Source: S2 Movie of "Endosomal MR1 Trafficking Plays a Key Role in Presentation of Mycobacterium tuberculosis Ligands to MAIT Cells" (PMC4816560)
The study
MR1 is a Class I-like molecule that presents small-molecule metabolites to MAIT cells. The authors express MR1 fused to GFP in human airway epithelial cells to find where it is inside the cell, and test which trafficking proteins matter for presenting Mycobacterium tuberculosis ligands.

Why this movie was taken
It is part of the basic description of MR1-GFP in living cells. BEAS-2B bronchial epithelial cells were transfected with MR1-GFP; one hour later a CellLights lysosome reagent (Lamp1-RFP, according to the paper's matching figure) was added, and cells were incubated for 30 hours. No infection or added ligand is mentioned. Green should be MR1-GFP and red the lysosome marker (colours inferred from the fluorophores, not labelled in the frames); overlap of the two would look yellow. Single merged panel with a grid overlay. Imaged live every 5 s for 10 min on a wide-field deconvolution system; no clock is printed. Scale bar 10 µm.

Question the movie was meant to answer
Where is MR1-GFP in the living cell relative to the lysosome marker, and how do the two signals behave over time?

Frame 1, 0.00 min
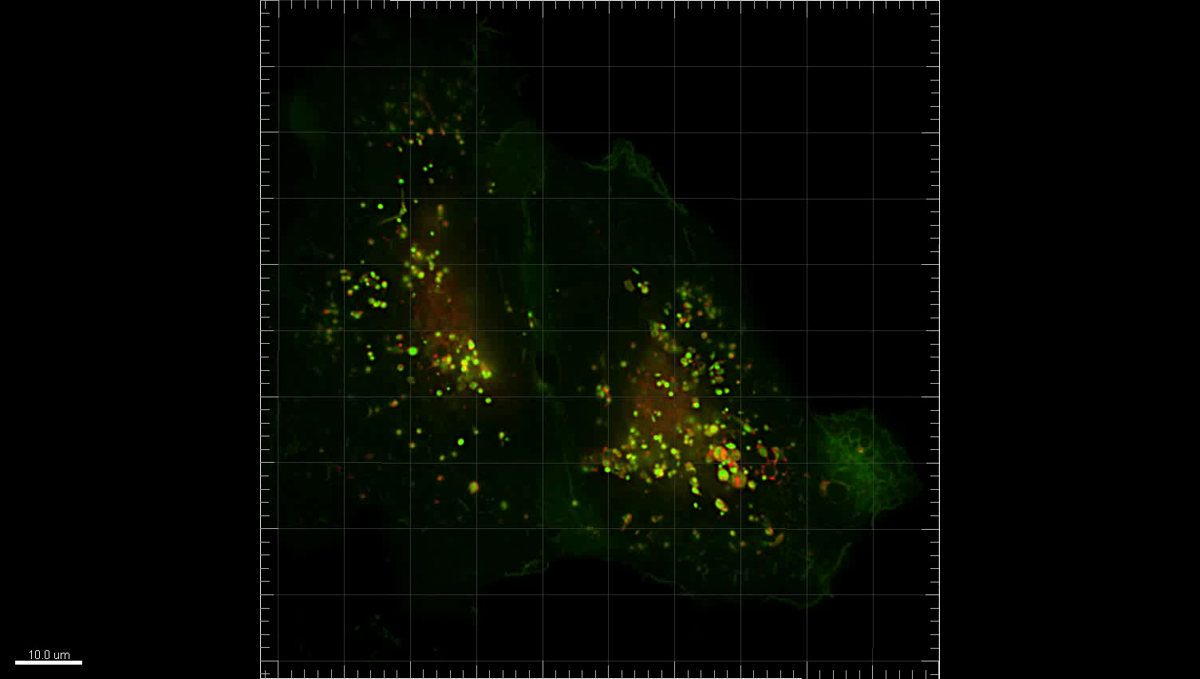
Bronchial epithelial cells sample small metabolites with MR1, a transmembrane Class I-like protein that assembles in the ER with β2-microglobulin. In other work, much MR1 waits inside the cell, often in the ER. Ligand binding favours its export to the surface, where MAIT cells can read it, and it is later internalised to endosomes. Where M. tuberculosis ligands are loaded is less clear, so the movie asks whether MR1 occupies late endosomes and lysosomes, marked by Lamp1-RFP, and whether the two travel together.

With no infection or added ligand mentioned, these cells already hold most of their bright MR1-GFP in discrete vesicles, densest in the central cytoplasm and scattered outward. Many carry both proteins, but in unequal proportions: some are MR1-rich with little Lamp1, a few mostly Lamp1. The larger compartments in one cell's cluster show MR1-rich and Lamp1-rich zones side by side, suggesting separate membrane domains or closely docked organelles. The pool therefore seems to span a range of endolysosomal identities. Fainter MR1 lines the cell borders and ruffled edges, consistent with a small surface pool, though overexpression may inflate any of these pools. The diffuse central haze is probably out-of-focus signal, so I would not assign it to an organelle. A single frame cannot show traffic.

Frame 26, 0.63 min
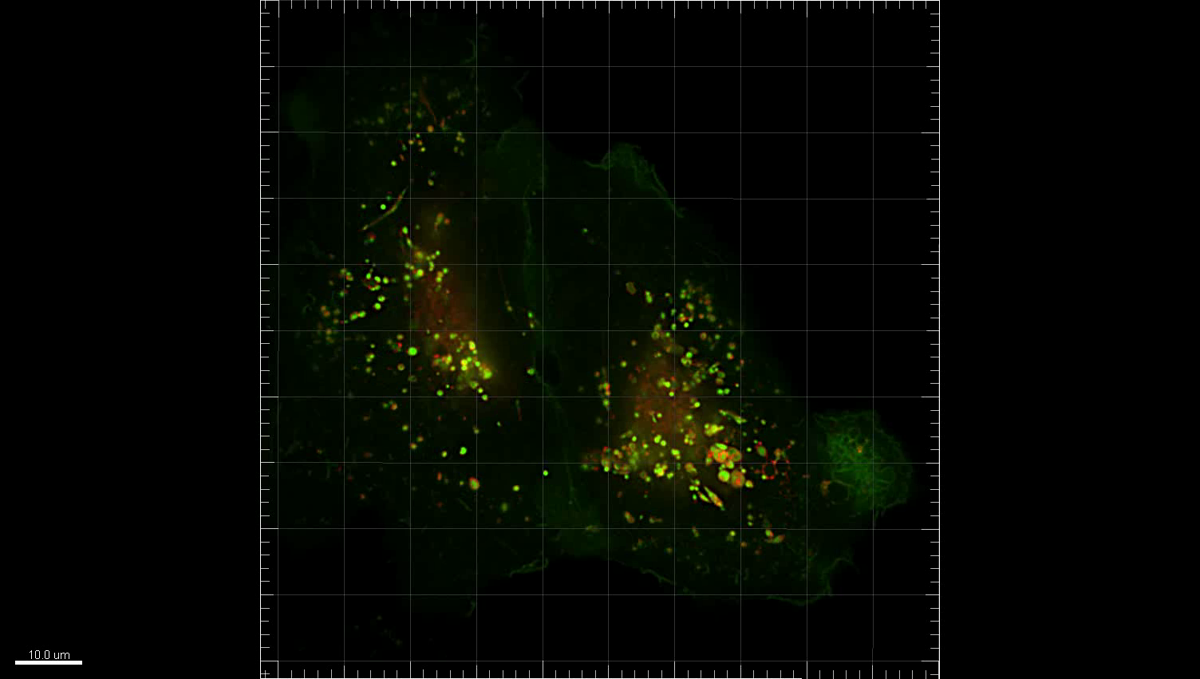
The endolysosomes holding MR1 are mobile, and their membranes reshape as they travel. In the left-hand cell, a tubule above the central cluster, carrying both MR1-GFP and Lamp1-RFP, is already about 7 µm long and sharply bent when the movie opens. Within about 40 s it unbends and lengthens to 9-10 µm, and its outer end slides about 3 µm away from the cluster. Beside the other cell's large vesicles, a rounded dual-positive compartment becomes spindle-shaped. Motors pulling along microtubules probably drive both changes. In dendritic cells, lysosomal tubules serve MHC class II presentation (reviewed in PMC11188082), but nothing here shows delivery or fission.

Transport is uneven. Most clustered vesicles stay near their starting places, while a few MR1-bright ones change position in the sparse cytoplasm between clusters.

I should soften my earlier reading of side-by-side zones: the large vesicles now show more overlap, and if the channels were exposed in sequence, movement alone could separate the signals. The Lamp1-rich, MR1-poor spots near them persist, so differing composition still looks real.

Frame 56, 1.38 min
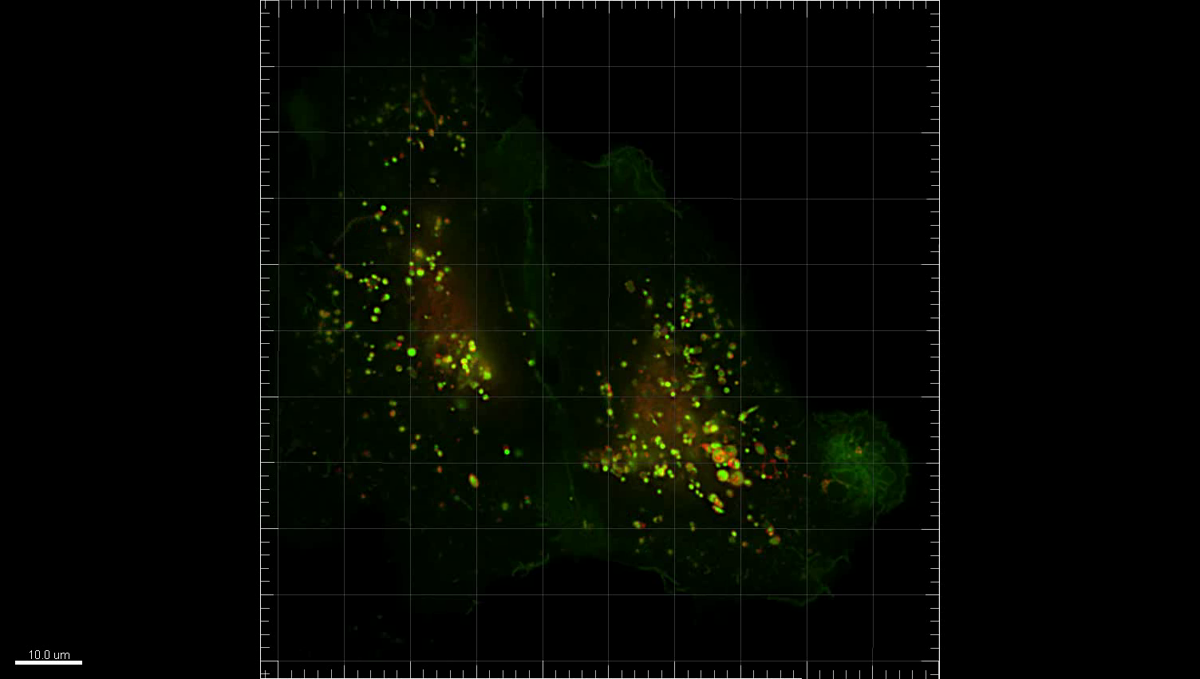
Endolysosomal transport here comes in bursts: most organelles hold position while a few move micrometres between images about 15 s apart. In the left-hand cell, the dual-positive tubule slides lengthwise toward the cell margin, both ends advancing about 5 µm while its length stays near 9 µm, and then bends in the middle. Travel as a whole fits motors carrying it along a microtubule better than simple stretching.

Below that cell's cluster, a vesicle holding both proteins sits still until 0.88 min, then moves about 5.5 µm toward the cluster by 1.38. Its MR1 and Lamp1 signals coincide while it rests and lie about 1 µm apart only once it moves. The channels were therefore probably exposed in sequence, and this is one dual-positive vesicle in motion rather than an MR1 vesicle meeting a Lamp1 spot.

The spindle-shaped compartment beside the other cell's large vesicles gives way to rounder profiles. Relaxation, fission or rotation could each explain that. Isolated MR1 vesicles also disappear, but a nearby one blurs first, so vesicles leaving focus is likelier than surface delivery. Most clustered organelles stay put, retaining their mixed MR1/Lamp1 proportions.

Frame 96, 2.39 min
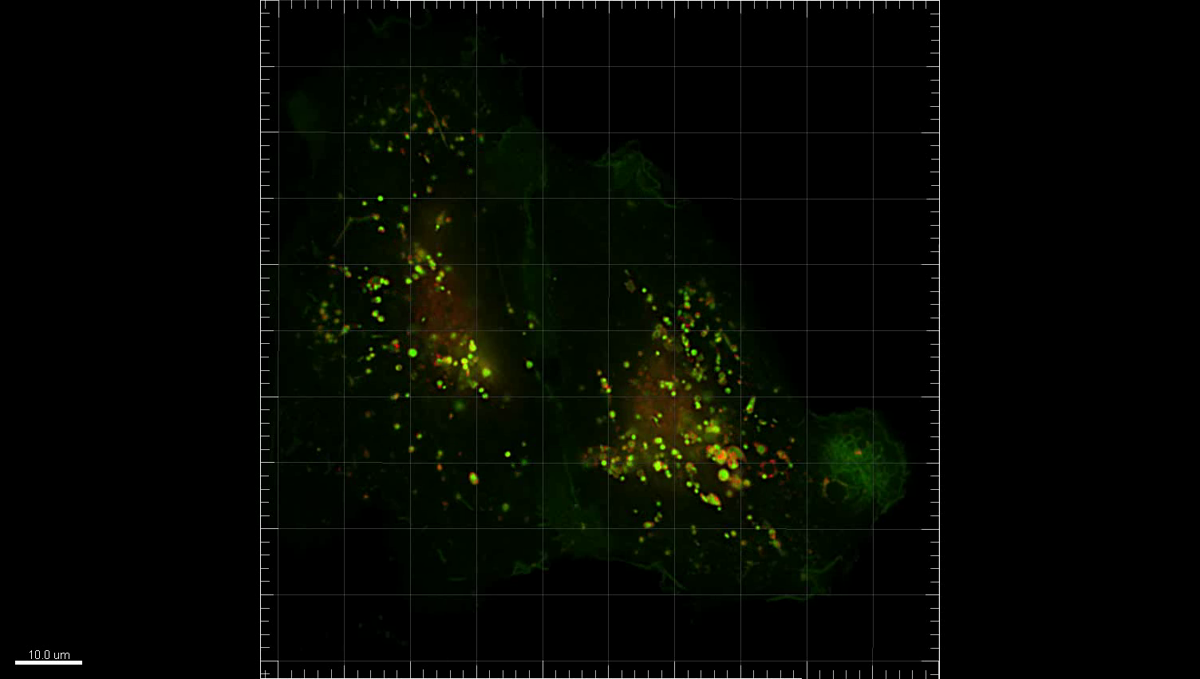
The endolysosomes are mostly docked or tethered in this interval, and the one that just travelled has stopped. Below the left-hand cell's cluster, that vesicle stays parked for about a minute with its MR1 and Lamp1 superimposed again. This supports one organelle carrying both proteins, whose two images separate only while it moves.

The dual-positive tubule in that cell keeps both ends nearly in place while its middle straightens, then bows again by 2.39 min. At 1.63 min its MR1 image is bowed and its Lamp1 image nearly straight, so it probably flexes faster than the gap between exposures. Ends held on tracks with a slack middle would behave this way. In the other cell, an elongated MR1-rich compartment turns and a few neighbours stretch, while the large vesicles remain clustered.

Beside them, the Lamp1-rich spots have outlined a small ring since the first image. I previously treated them as separate organelles; some may instead belong to one rounded compartment's limiting membrane, or be small lysosomes docked around it. Surface MR1 shows no clear gain.

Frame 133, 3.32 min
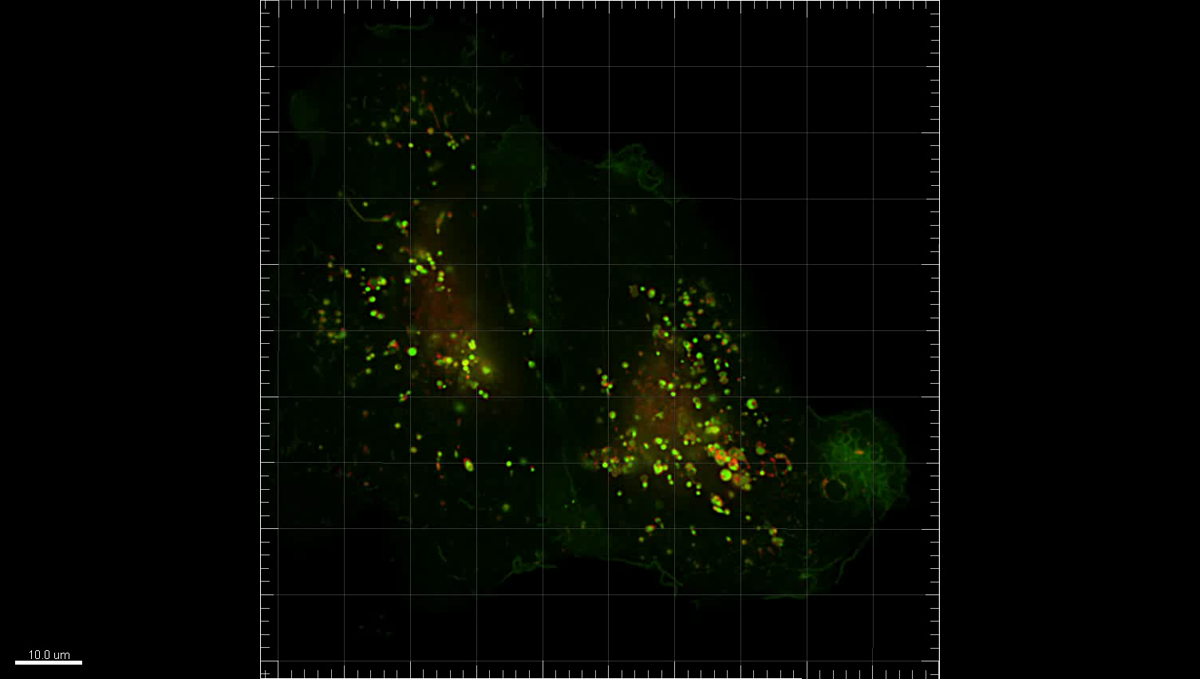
The endolysosomes reshape without losing their mixed identity. In the left-hand cell, the dual-positive tubule keeps its inner part near the cluster, but its outer arm swings onto a different path, its tip ending roughly 7 µm from its previous position. Its outer end is therefore not firmly anchored; it more likely switches tracks or retracts and re-extends.

Beside the other cell's cluster, the spindle-shaped MR1-rich compartment keeps its shape until about 2.86 min and is round by 3.02 min. Release of motor tension would explain so fast a change, although rotation toward the viewer could mimic it.

Below the left-hand cluster, an elongated vesicle carrying both proteins stays put, then shifts about 1.5 µm toward the cluster between 3.02 and 3.17 min with its Lamp1 still attached, another case of the two proteins moving as one unit. The Lamp1-rich ring persists as a broken outline, favouring one compartment's limiting membrane over scattered lysosomes. Beside it, a compact compartment draws out into an arched tubule, Lamp1-rich along most of its length with an MR1-bright tip. Most other vesicles remain docked, and surface MR1 shows no clear gain.

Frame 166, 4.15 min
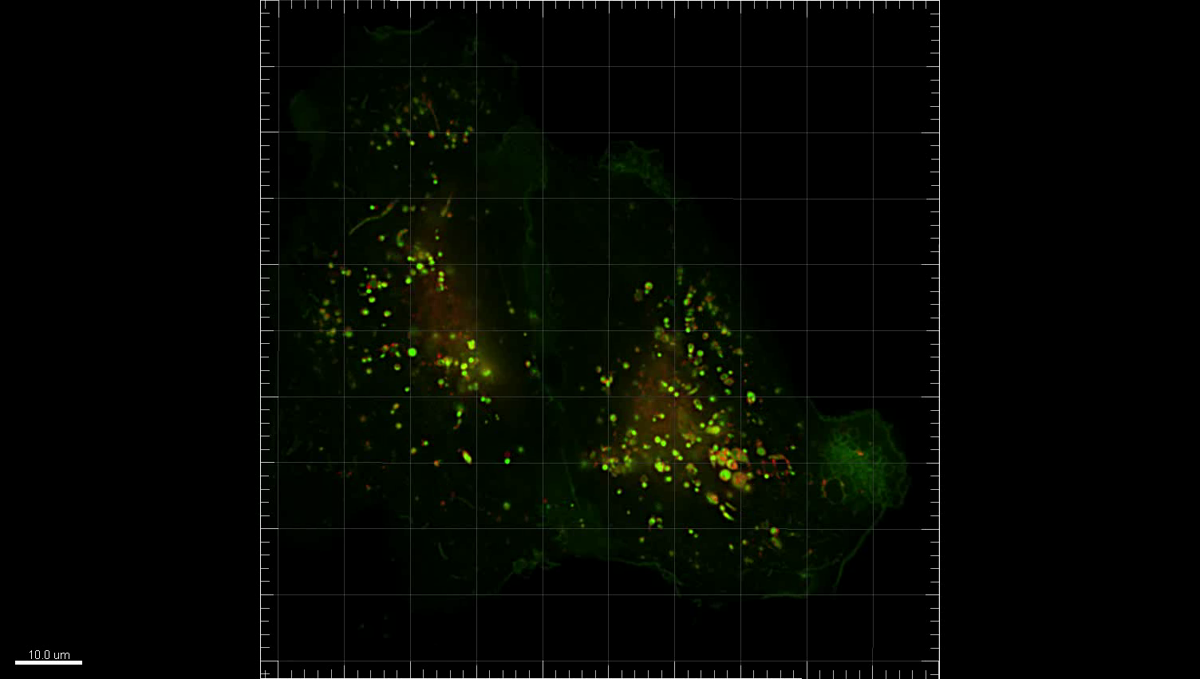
The endolysosomes keep remodelling while most stay docked. In the left-hand cell, the dual-positive tubule first hooks, then by 4.02 min lies along a straighter path and ends as a shallow S about 10 µm long. Its outer end has swung roughly 6 µm toward the cell's side, which supports track switching or re-extension over a fixed microtubule path. Both MR1 and Lamp1 remain along it, with no visible fission. A short curved compartment also appears beside the cluster by 4.15 min.

Below that cluster, the rounded dual-positive vesicle becomes spindle-shaped by 3.47 min and stays so, as if held under tension. Nearby, the vesicle parked since 1.38 min keeps both proteins; at 4.15 its Lamp1 image lies about 1 µm nearer the cluster than its MR1 image, the separation it showed when it last moved, so it has probably started off again.

At the border between the cells, a dual-positive vesicle travels about 5 µm along the border toward an MR1-bright one, its Lamp1 image leading in the direction of travel. The MR1-bright vesicle then blurs and dims. It could have left focus; surface MR1 shows no gain to suggest delivery. The broken Lamp1 ring persists.

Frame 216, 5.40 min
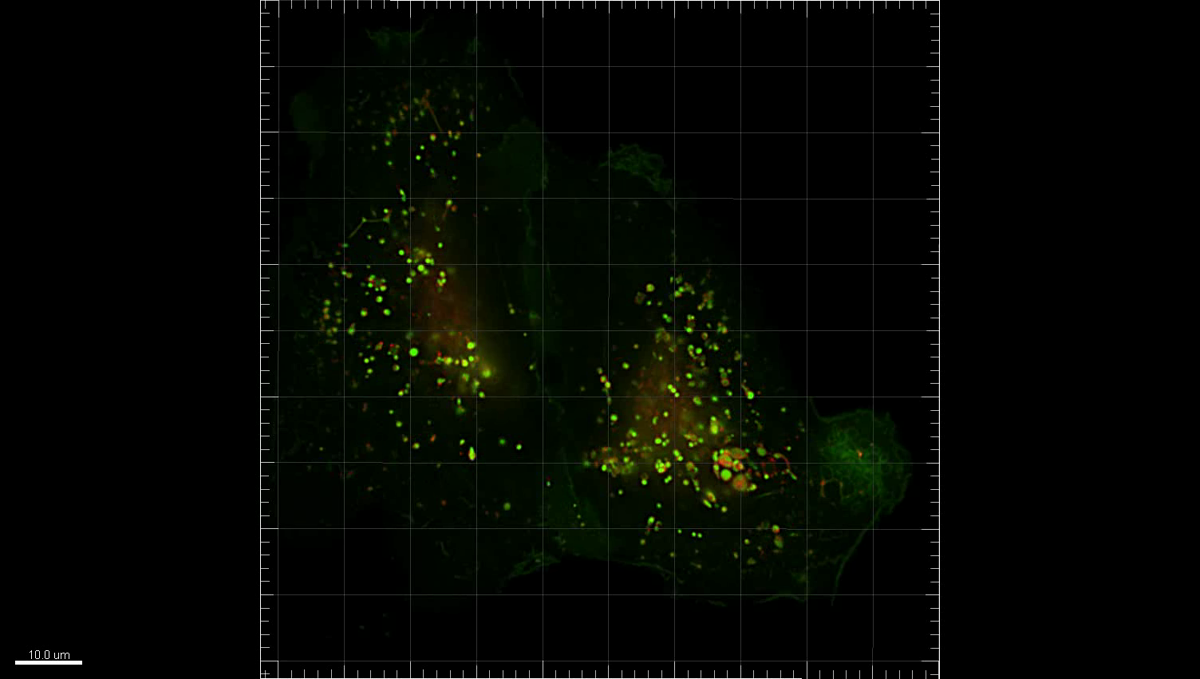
Tubules in the left-hand cell now kink, thin or draw back. The long dual-positive tubule stays fairly straight to about 4.65 min, then bends near its inner end and becomes thinner with small swellings. MR1-bright vesicles lie against its inner end; they may be docked there or bulging from the tubule. A short rod above the central cluster first travels about 4 µm outward by 4.90 min, 4-5 µm long, then backs up, and by 5.40 little remains at its old site beyond a faint line and a round vesicle. Opposing pulls from kinesin and dynein would explain such a reversal, though tilting could hide part of the rod. Below the cluster, the spindle shortens by 4.57 min.

The vesicle parked since 1.38 min leaves between 4.35 and 4.57 min and reappears about 4 µm nearer the cluster, still holding both proteins, so MR1 and Lamp1 travel together there. Other MR1 vesicles now occupy the gap between the upper group and the cluster.

In the other cell, a vacuole about 3.5 µm wide beside the ruffled protrusion becomes more angular but keeps its dark lumen. MR1 lines it, with a Lamp1-rich patch on the side facing the cell body. The large mixed vesicles remain clustered, and surface MR1 shows no clear gain.

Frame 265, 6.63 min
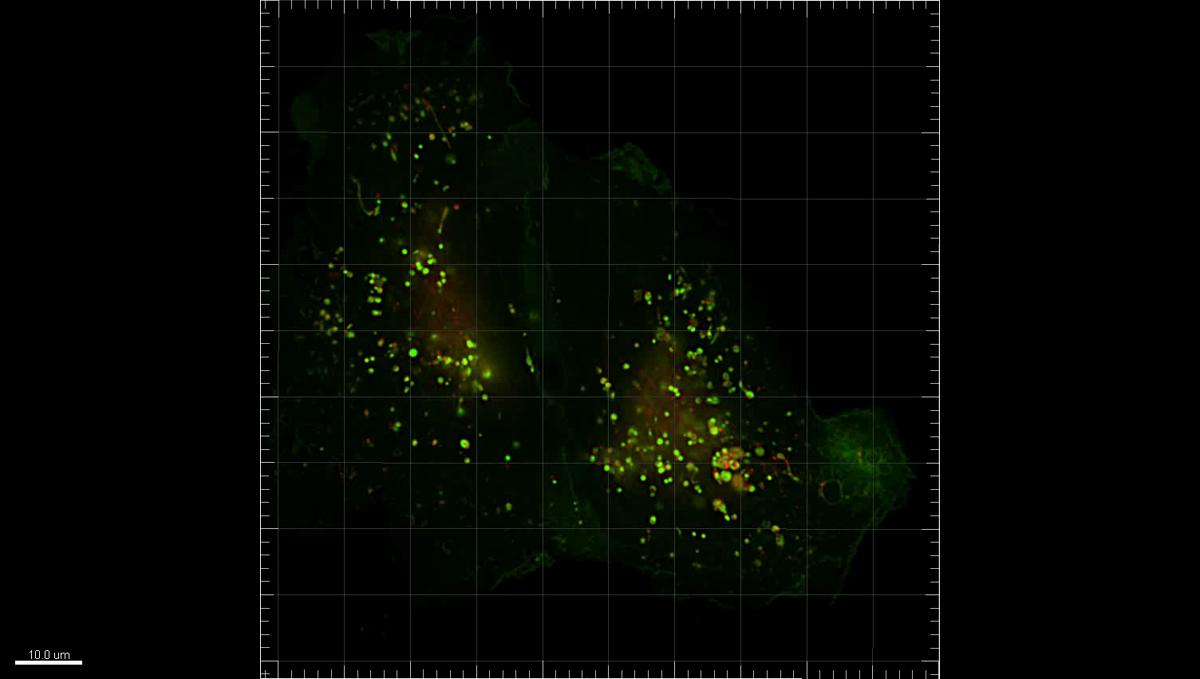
The endolysosomes cycle between stretched and relaxed shapes, so last interval's collapse was not lasting. In the left-hand cell, the long tubule hooks by 5.80 min, straightens by about 6.03, then bends again by 6.43. Its inner end stays near the same spot while the outer arm ends about 9 µm from where it lay, as if one end is anchored and motors pull the other along changing tracks. The rod above the central cluster re-extends to more than 4 µm, while the spindle below the cluster rounds up by 6.43, keeping both proteins.

An MR1-bright, Lamp1-poor spindle appears at the border between the cells by 6.03 min, beside a mixed vesicle that was already there, and persists. It may be an arriving carrier, a structure entering focus or a membrane fold; it does not show surface delivery.

In the other cell, the vacuole beside the protrusion rounds up again around its dark lumen, its rim now continuous. The membrane therefore deforms and recovers without the compartment collapsing. The large compartments shift their profiles but keep mixed MR1 and Lamp1.

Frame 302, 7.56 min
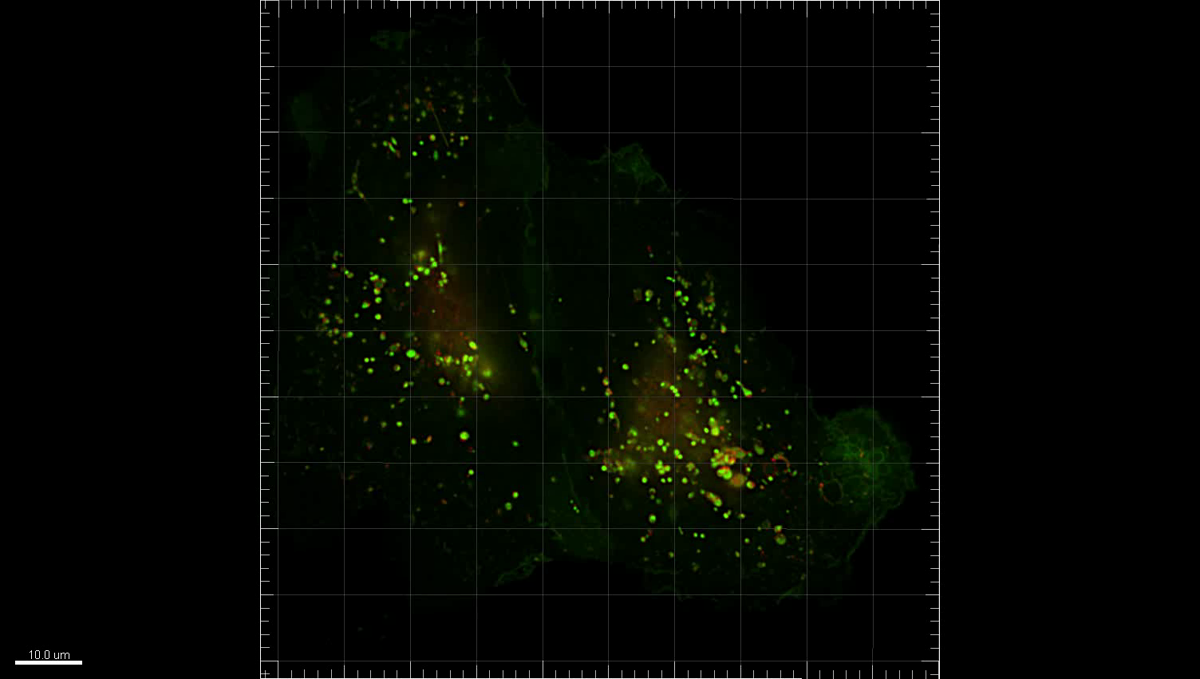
The left-hand cell's tubular endolysosomes change in two ways. The rod above the central cluster is carried inward stepwise over 45-60 s, ends about 5 µm closer, and then lies against the clustered vesicles with its long axis preserved. That looks like transport toward the cell centre, probably by dynein, rather than simple relaxation. The long dual-positive tubule loses its hook and becomes beaded, with short side branches, while still spanning about 9 µm. Swellings joined by thin necks could mean pinching, or membrane drawn thin under tension; I cannot claim fission.

In the other cell, the arched Lamp1-rich tubule beside the large vesicles tightens into a horseshoe, but its MR1-bright tip stays free, so it is an open tubule next to the Lamp1-rich ring rather than a ring itself. The vacuole near the protrusion persists. On the side facing its neighbour, mixed vesicles form a short file, as if sharing a microtubule track or belonging to one beaded tubule.

The MR1-bright border spindle shifts about 3 µm and shortens. Its movement makes a membrane fold less likely, but surface MR1 shows no clear gain.

